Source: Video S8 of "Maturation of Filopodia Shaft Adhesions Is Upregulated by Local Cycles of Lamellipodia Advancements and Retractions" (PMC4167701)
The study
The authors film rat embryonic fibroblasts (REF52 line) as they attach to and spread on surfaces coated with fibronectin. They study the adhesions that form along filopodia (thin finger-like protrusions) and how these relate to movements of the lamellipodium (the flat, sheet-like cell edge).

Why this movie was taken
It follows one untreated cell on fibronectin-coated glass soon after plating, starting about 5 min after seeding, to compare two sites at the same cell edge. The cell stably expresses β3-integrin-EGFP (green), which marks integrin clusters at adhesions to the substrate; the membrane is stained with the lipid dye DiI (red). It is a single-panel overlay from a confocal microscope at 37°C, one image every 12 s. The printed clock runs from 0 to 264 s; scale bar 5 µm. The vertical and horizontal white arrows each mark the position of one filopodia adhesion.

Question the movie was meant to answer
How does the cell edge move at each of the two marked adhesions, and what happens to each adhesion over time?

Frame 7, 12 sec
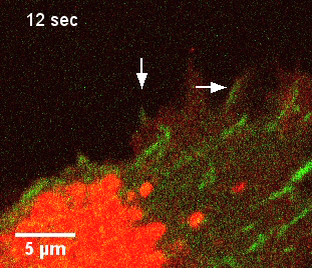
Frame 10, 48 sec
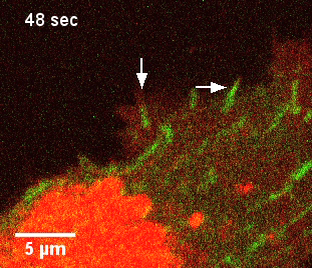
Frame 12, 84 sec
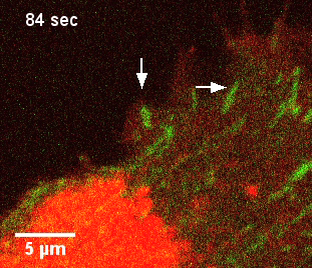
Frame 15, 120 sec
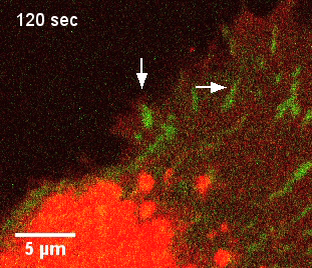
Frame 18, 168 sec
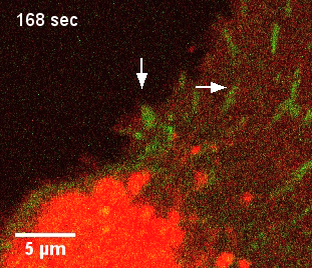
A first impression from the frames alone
Adhesion fate follows how long the lamellipodium edge stays: brief contact is followed by loss, prolonged contact by enlargement. Frames: both β3-integrin streaks gain signal as the sheet reaches them (about 24-48 s). The edge leaves the horizontal-arrow adhesion between 48 and 84 s, and that adhesion then fades in place. At the vertical arrow the edge remains at the outer end and the cluster broadens and persists to 264 s. Both sites are in one cell and one field, so bleaching alone cannot produce opposite trends. Inference: a paused edge may keep the filopodial anchor loaded by retrograde flow and contraction, so contact time would set adhesion size. The reverse, a strong adhesion holding the edge, is equally compatible.

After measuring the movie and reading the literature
Anchors at paused cell edge grow; overrun fade
In one spreading fibroblast, an integrin anchor where the cell edge stopped became broader and lasted, while a neighbour that the edge ran past faded; the source paper shows this same movie for exactly that point.

Cells anchor to the surface through integrin clusters along filopodia, and the lamellipodium later sweeps over them. Does an anchor's fate follow how long the sheet's edge stays beside it? Cause cannot be tested here: the edge was not manipulated, and neither actin flow nor force was imaged.

The association is seen in two of two marked adhesions, in one cell. At the vertical arrow the edge reaches the outer tip by 24 s and stays within 0.7 µm to the end. At the horizontal arrow the tip is already inside the membrane signal at 0 s; the edge lingers within 0.5 µm until 72 s, then leaves and lies about 3 µm ahead from 144 s. The vertical cluster widens from 0.42 to 1.10 µm; the horizontal one never widens. By the end the vertical core keeps 0.73-0.86 of its 72-108 s signal and the horizontal 0.48-0.50, against 0.68-0.76 in four lamella references.

Some measurements weaken this. A fifth reference, at the left rim, falls to 0.41, as low as the horizontal adhesion. With a narrow mask and local flanks, the two adhesions lose contrast equally (0.41 and 0.39); the wide mask separates them (0.64 and 0.35). A step in diffuse green at 48 s makes early brightening partly suspect. Of two unmarked adhesions, neither fits cleanly: the middle one has the edge near its tip for most of the film and persists without widening; the upper-right one is overrun yet fades less than the horizontal one. Contact goes with persistence more clearly than with enlargement.

Four of four other movies agree, but two come from one cell region and two were only viewed.

The direction of cause stays open. The two marked adhesions were about equally strong at edge arrival, and the horizontal one was no weaker when its edge left, which speaks mildly against a strong adhesion holding the edge. A shared local cause is not excluded, since the vertical site lies beside the thick cell body. Loading by cyclic contraction is an inference here.

Nothing central is new. Figure 6B presents this movie, both arrows, the fates and kymographs. Figure 5C gives contact times of 542±360 s for 18 maturing and 69±47 s for 6 disassembling adhesions. Figures 1 and S1 show widening during the pause, Figure 4 the effect of blocking contractility, and the Discussion proposes the mechanism. The nearest other work opened shows new adhesions slowing actin flow near the edge. Only the middle adhesion is left over, and it may simply be slow.

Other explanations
1. Reverse cause, a strong adhesion holds the edge: not excluded. For: the edge never passed V. Against: H was at least as bright as V when its edge left (72 s: lamella-normalised 2.60 vs 1.84) yet did not hold it. At their own arrivals the two were about equal (V 0.73 at 24 s; H 0.78 at 0 s or later), so strength at arrival does not discriminate. About 0.2. 2. Common local cause (geometry, Rac, spreading direction): V lies beside the thick cell body and H on the spreading flank; untested; about 0.3. 3. Bleaching or background loss as the whole explanation of H: against, 4 of 5 references; for, the left rim (0.41) and the similar narrow-mask net fall of V and H. Cannot explain V's broadening. About 0.1. 4. Laser, gain or focus steps: affect both sites; a caveat for early brightening only. 5. V's broadening as recruitment or merging of small neighbouring clusters: clusters do appear beside it; not resolved, and the paper also describes new clusters at the sides of maturing adhesions.

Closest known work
PMC4167701 (opened, source): same movie, same finding, same proposed mechanism. PMC2535565 (opened, passages): new focal adhesions slow actin flow and the lamellum boundary advances to them; supports influence of adhesion on edge zone; not filopodia adhesion fate. PMC3726642 (opened, passages): adhesion growth needs a minimum of myosin-driven retrograde flow rather than high tension; no edge contact time in the passages read. PMC2910478 (opened, passages): filopodia as mechanical link between protrusion and contraction; no fate by contact time in the passages read. PMC6689027 (search opening only): myosin IIA-dependent filopodia adhesion. Left as new: only the single middle adhesion that stays without widening.

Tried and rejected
Bleaching as sole cause: rejected with 4 of 5 references, not with the left rim. Narrow-mask local contrast did not separate V from H. My first argument that H was brighter at edge arrival compared the same clock time, not arrival times; withdrawn, since the two are about equal at arrival. Single-line kymographs cut by the burnt-in arrows, replaced by masked edge distance. Mask on the large right-hand adhesion was misplaced and not used. Repeated frames: only end stills.

